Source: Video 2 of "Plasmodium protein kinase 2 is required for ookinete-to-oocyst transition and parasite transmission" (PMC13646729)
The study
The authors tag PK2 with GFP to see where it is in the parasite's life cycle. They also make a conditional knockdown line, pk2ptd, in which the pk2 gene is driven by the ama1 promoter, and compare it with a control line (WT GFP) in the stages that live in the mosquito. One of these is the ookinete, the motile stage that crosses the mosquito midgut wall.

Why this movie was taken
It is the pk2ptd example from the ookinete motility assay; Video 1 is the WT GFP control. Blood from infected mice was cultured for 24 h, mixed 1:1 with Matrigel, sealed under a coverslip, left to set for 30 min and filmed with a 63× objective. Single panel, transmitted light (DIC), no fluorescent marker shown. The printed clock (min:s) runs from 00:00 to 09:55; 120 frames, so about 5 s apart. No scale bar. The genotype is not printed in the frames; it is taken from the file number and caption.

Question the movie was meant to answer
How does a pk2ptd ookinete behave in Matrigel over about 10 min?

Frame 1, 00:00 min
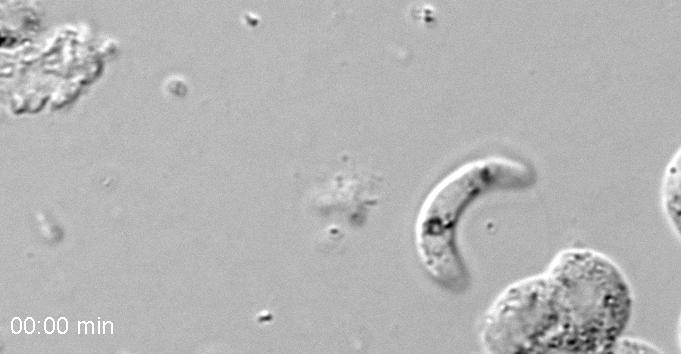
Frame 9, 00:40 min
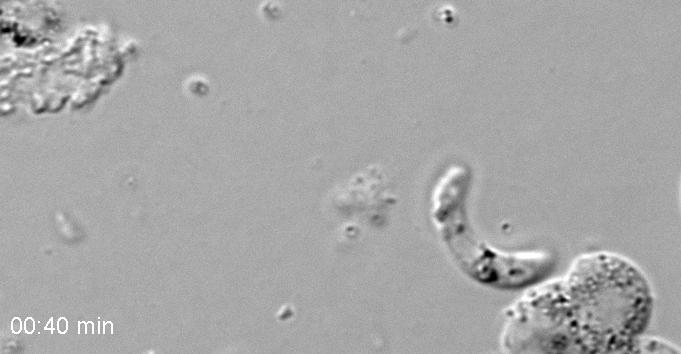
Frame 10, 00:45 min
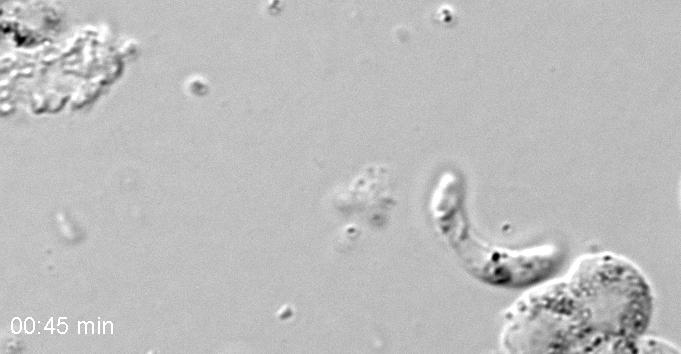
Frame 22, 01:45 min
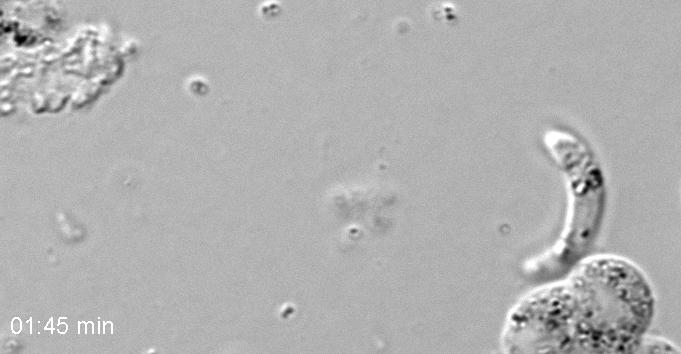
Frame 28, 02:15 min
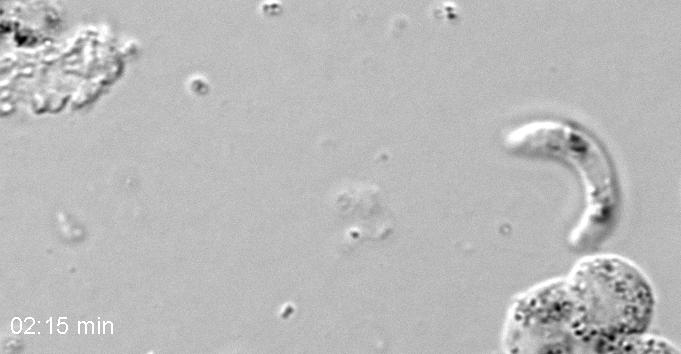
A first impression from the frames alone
Switch from one-sided circling to alternating bends. Seen: the cell advances about two body lengths through most of a circle without reversing its bend up to about 03:40, then reverses roughly every 0.7 body length. One constant helical pitch does not explain both phases. Inference: contact with glass or a gel interface may suppress rolling until the cell tilts off it. The rear tip leaving focus from 02:50, just before the first reversal, fits such a departure. A change in adhesion or signalling is the alternative.

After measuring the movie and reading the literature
One malaria ookinete circles, then corkscrews
In one cell of one movie, a mosquito-stage malaria parasite glided almost once round a circle, always bent to the same side, and then took a wavy path on which its bend changed side four times, for reasons the film cannot show.

The tests that would explain this event could not be run: there is no depth data, roll could not be measured, and the only control cell barely moves. What follows concerns one switch in one cell.

Ookinetes are crescent-shaped and normally glide through Matrigel as a helix, because the motor both pushes the bent body forward and rolls it (established). Seen from the side, such a cell seems to bend left and right in turn. The first reader noticed that this pk2ptd ookinete at first did not.

That is correct. With the stage jump removed and a midline fitted to every frame, the cell stays bent to one side to frame 47 while its heading turns 336 degrees over two body lengths, on a circle of radius 0.35 body length. Its bend then flips at frames 48, 66, 90 and 113, every 0.56-0.77 body length. Four measuring windows agree; the last flip is near debris and less secure.

The claim that one constant pitch cannot explain both parts is supported, less strongly than I first measured. Separate helices fit each part to 0.015-0.02 body length; the best shared helix fits the circle to 0.041 and the wavy part to only 0.115. A helix that drifts slowly remains possible, and the bend does weaken twice during the circle.

If the cell is about 12 um long, the second part has the published wild-type pitch and radius, though a longer period. The circle is the less usual part, but ookinetes are known to circle between soft gels and on the gut surface, and a single Toxoplasma cell can change gliding mode within minutes. The simplest reading is a passage between two known gaits.

The proposed cause, tilting off glass or an interface, is untested. The rear tip does leave focus at frames 31-46 while the rest of the cell stays sharp. But it is nearly as blurred at frames 1-7, during circling, and at 61-72, around an ordinary flip, and the cell is later sharp beside static debris. Tip blur fits any curved cell in three dimensions. Host cells touch the ookinete during part of the circle and may have shaped it, but turning began before contact and went on after.

The passages read in the source paper treat speed, not path shape; Fig 3F itself was not available. The nearest paper, PMC8033522, shows circling or directional ookinetes on different gels. What is left as new is the change inside one cell. A z-stack movie near and far from glass, in both lines, would decide the cause.

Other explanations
1. One helix with slowly changing radius, pitch or axis, no discrete change of mode (about 30%). For: bend weakens at frames 17 and 34-45; a tilted helix (0.40 L, 0.25 L) also draws the circle; the joint helix is not wildly wrong for the circle (0.041 L). Against: the same joint helix fits the alternating part poorly (0.115 L). 
2. One truly constant helix whose axis merely tilts (about 5%): all shared fits are worse than separate ones. 
3. Host cells guided the circle (about 10% as main cause; some contribution likely). For: contact at about frames 8-25, where front bend falls to near zero. Against: heading turned 52 deg by frame 7, mostly before contact, and about 90 deg after frame 28, clear of them. 
4. PK2 loss altering adhesion or signalling: untestable with one mutant cell and a barely moving control. 
5. Stage jump, focus change or splice (under 3%): jump ends by frame 9, clock continuous, bright dust steady. 
Rivals 3 and 4 are possible causes and overlap with the readings above, so the percentages do not add to 100.

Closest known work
Nearest: PMC8033522 (opened). Ookinetes between hydrogels mostly circle on soft gels and move more directionally on stiff ones. Same: circling is a known ookinete gait that depends on surroundings. Differs: different cells on different gels, linear rather than helical second gait. Left as new: the change inside one cell, in one Matrigel field. 
PMC4286792 (opened, 15, 30): left-handed helix in Matrigel; matches the second part in pitch and radius but not in period. 
PMC7471008 (opened, 29): ookinetes spinning in circles on the gut surface; three gaits cited. 
PMC2742896 (opened, 33): origin of this assay; rotation and forward speed measured separately. 
PMC3402405 (opened, 17): 84% of motile WT ookinetes helical, IMC1h mutants straight. 
PMC3906025 (opened, 28): Toxoplasma circles on glass, corkscrews in Matrigel. 
PMC11631758 (opened, 36): a single Toxoplasma cell switches gliding modes within minutes. 
PMC8033511 (opened, 34): commentary on PMC8033522.
All were read as passages around search words, not in full.

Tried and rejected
First segmentation locked onto host cells; they were masked. Pigment position as a roll marker: crosses the midline near the first flip but does not follow the later ones, and DIC shading confounds it; this went against a simple roll reading and is left open. Weak dot as focus reference dropped for brighter dust; another bead changed contrast late in the film. Debris at (360,211) changes form over frames 22-30 and is no focus standard. Tip blur as evidence of leaving a surface: rejected as non-specific. The earlier fit figure of 0.274 was too strong a rejection of a shared helix and is corrected by a check. Searches found no circle-to-helix switch in one ookinete.

